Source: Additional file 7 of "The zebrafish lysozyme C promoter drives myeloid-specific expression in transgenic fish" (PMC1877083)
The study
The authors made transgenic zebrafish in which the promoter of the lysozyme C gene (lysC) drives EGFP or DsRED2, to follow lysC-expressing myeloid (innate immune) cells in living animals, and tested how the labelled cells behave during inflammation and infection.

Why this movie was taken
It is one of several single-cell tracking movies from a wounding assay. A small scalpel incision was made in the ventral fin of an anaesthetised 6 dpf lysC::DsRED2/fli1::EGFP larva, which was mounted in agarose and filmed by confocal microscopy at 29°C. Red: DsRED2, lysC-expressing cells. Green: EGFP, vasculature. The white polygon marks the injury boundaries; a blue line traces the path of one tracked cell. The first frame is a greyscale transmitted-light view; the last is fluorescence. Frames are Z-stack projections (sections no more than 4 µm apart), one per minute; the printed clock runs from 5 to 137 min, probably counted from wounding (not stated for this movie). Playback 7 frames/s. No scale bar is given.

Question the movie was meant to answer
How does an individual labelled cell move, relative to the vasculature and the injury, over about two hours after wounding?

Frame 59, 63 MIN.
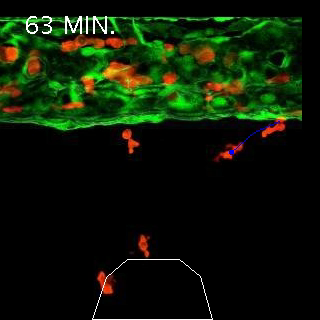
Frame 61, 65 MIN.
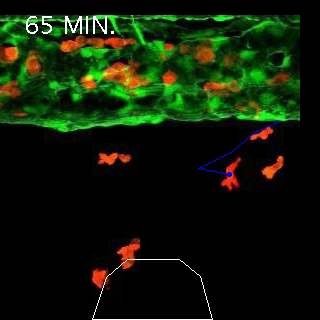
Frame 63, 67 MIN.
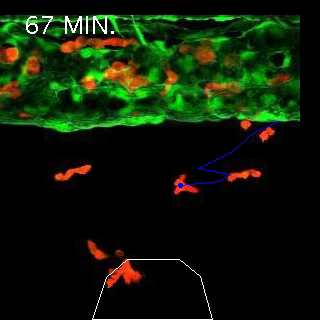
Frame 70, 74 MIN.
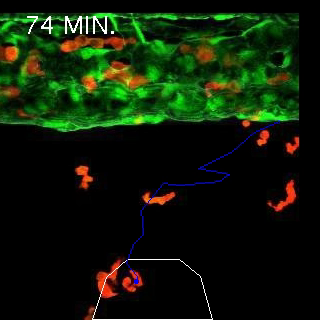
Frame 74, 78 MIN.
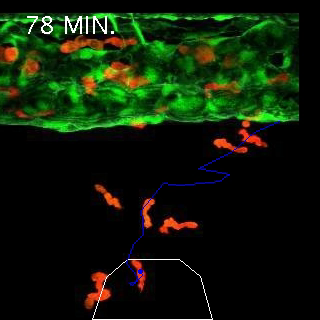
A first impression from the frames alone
Several cells reuse one bent corridor, inward and later outward. Seen: the follower lies on or beside successive points of the tracked cell's path at 67-78 min and bends near the same turning point. At 95-97 min a departing V-shaped cell and a trailing body lie along the wound end of the same corridor, in the reverse direction. Inference: the bend shared by both cells is hard to explain by a smooth gradient alone and suggests a physical track, a trail left by the first cell, or cell-to-cell following. Use in both directions would favour a passive track. The tracked cell's own exit elsewhere shows the corridor is optional.

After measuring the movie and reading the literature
Two cells share a path, perhaps by chance
In one wounded zebrafish fin, one immune cell followed the bent route another had taken 3 to 9 minutes earlier, but randomised paths produce a shared stretch that long about half the time, and no cell was seen to go back out along it.

White blood cells marked red leave the tail vein and cross a wounded fin. The first reader saw several cells use one bent corridor, inward and later outward. The test that this needs, overlap beyond chance across all tracks, came out against it. What remains is one pair of cells in one fish.

In the copy of the recording without the drawn line (additional file 8), a second cell appears near the right edge at 65 min, while the tracked cell is at its zigzag. From 68 min it lies on the tracked cell's route for twelve frames, within 10 px throughout and within 5 px in ten of the twelve, through the bend and toward the wound; the cells are about 30 px long. The lag grows from about 3 to 9 min. Drift of the vessel is under 1 px. So the overlap is real as seen.

It need not mean anything. Among 24 different-cell pairs this one shares the longest stretch, 69 px. But when all tracks are randomised with their ends kept, the best pair shares at least that much in 52-62% of trials, and this pair alone does so in 9-11%. My earlier, smaller values held the leader's path fixed and ignored that the pair was chosen by eye. The null is crude and has little power, so guidance is unproven, not excluded.

Other measurements also go against a corridor. The other inbound cell traced stays about 32 px away. After the pair has passed, cells cross the bend no more than neighbouring strips. The V-shaped cell reaches back along the last stretch, but a minute later one of the two bodies there is at the wound and the other leaves on the far side, so none of three outward moves checked used the whole route. No line in the first transmitted-light frame follows the path, although the same score picks out three visible radial folds. In favour, the stretch nearest the wound stays busy, as crowding at that corner would also produce, and another cell retraced its own way along a different strip.

The paper treats cells singly; Figure 6A happens to show the follower on the drawn path, without comment. Files 8 and 9 are the same recording. The nearest work opened describes larval skin as a maze for neutrophils and first cells opening space for later ones in a microchannel. Track, trail and following were not imaged here and stay untested. Many tracked pairs in several fish, with labelled epithelium, would be needed.

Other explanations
1. Local guidance by tissue layout, such as gaps between skin cells. FOR: reported to set neutrophil routes in larval zebrafish skin. AGAINST: skin cells not imaged; the other inbound cell and later cells do not favour the bend. About 0.15.
2. Short-lived path or cue left by the leader. FOR: order and short lag; first cells open space for later ones in a microchannel. AGAINST: family-wise test; the follower is slower than the leader (11.9 against 22.9 px/min), the reverse of trailing cells in a check. About 0.1.
3. Lasting track used both ways (fibre, fold, nerve). FOR: radial lines near the wound; the author-tracked cell in file 8 retraced its own route for 79 px along a different strip. AGAINST: the same line score finds three visible radial lines at the 98th-99th percentile of shifted copies, but puts the leader's path, its last stretch and the follower's path at the 7th, 6th and 14th; no completed outward use. Only one transmitted-light frame (5 min) was scored. About 0.04.
4. Contact following. AGAINST: bodies already separate when the follower appears and the gap grows. Below 0.02.
5. Drift or drawn-line artefact. AGAINST: drift below 1 px; overlap present in the copy without the line. Below 0.02.

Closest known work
PMC12889812 (preprint, passages opened) is nearest: larval zebrafish epithelium as a 'maze' that sets neutrophil path. Same: bent routes in larval skin have a known possible cause. Differs: the passages read do not describe two cells sharing a bent route to a wound in vivo; pioneer and follower cells appear only in its microchannel assay.
PMC12140350 (passages opened): pioneer cells deform a soft interface, trailing cells move faster, interface relaxes. Differs: microchannel; here the follower is slower.
PMC8298094 (passages opened): a pioneer neutrophil becomes the focus of a swarm; shared destination, not shared path.
PMC2752192 (abstract opening only): keratocytes follow fibronectin trails for a time, then leave.
PMC3413999 (abstract opening only): whether reverse migration is directed or random.
What is left as new: one uncommented example of two overlapping wound-bound tracks, not shown to exceed chance.

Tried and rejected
My first null (follower only randomised) and my earlier reading of even odds for guidance: withdrawn after the family-wise test. My earlier count of 27 different-cell pairs is corrected to 24; four of the 28 pairs are two segments of one cell, and further shared identities after crowding at the wound cannot be excluded. Lasting-track test by red occupancy: the excess over the whole corridor (1.98 against 1.37-1.56) comes from the stretch nearest the wound; the bend shows none. Brightfield line along the path: not found, with a positive control that worked. Replicate from files 8 and 9: same recording. Outward use by the V-shaped cell: not completed. Tests that the claim needs and that cannot be run here: depth, labelled skin or matrix, more fish, removal of the leader.

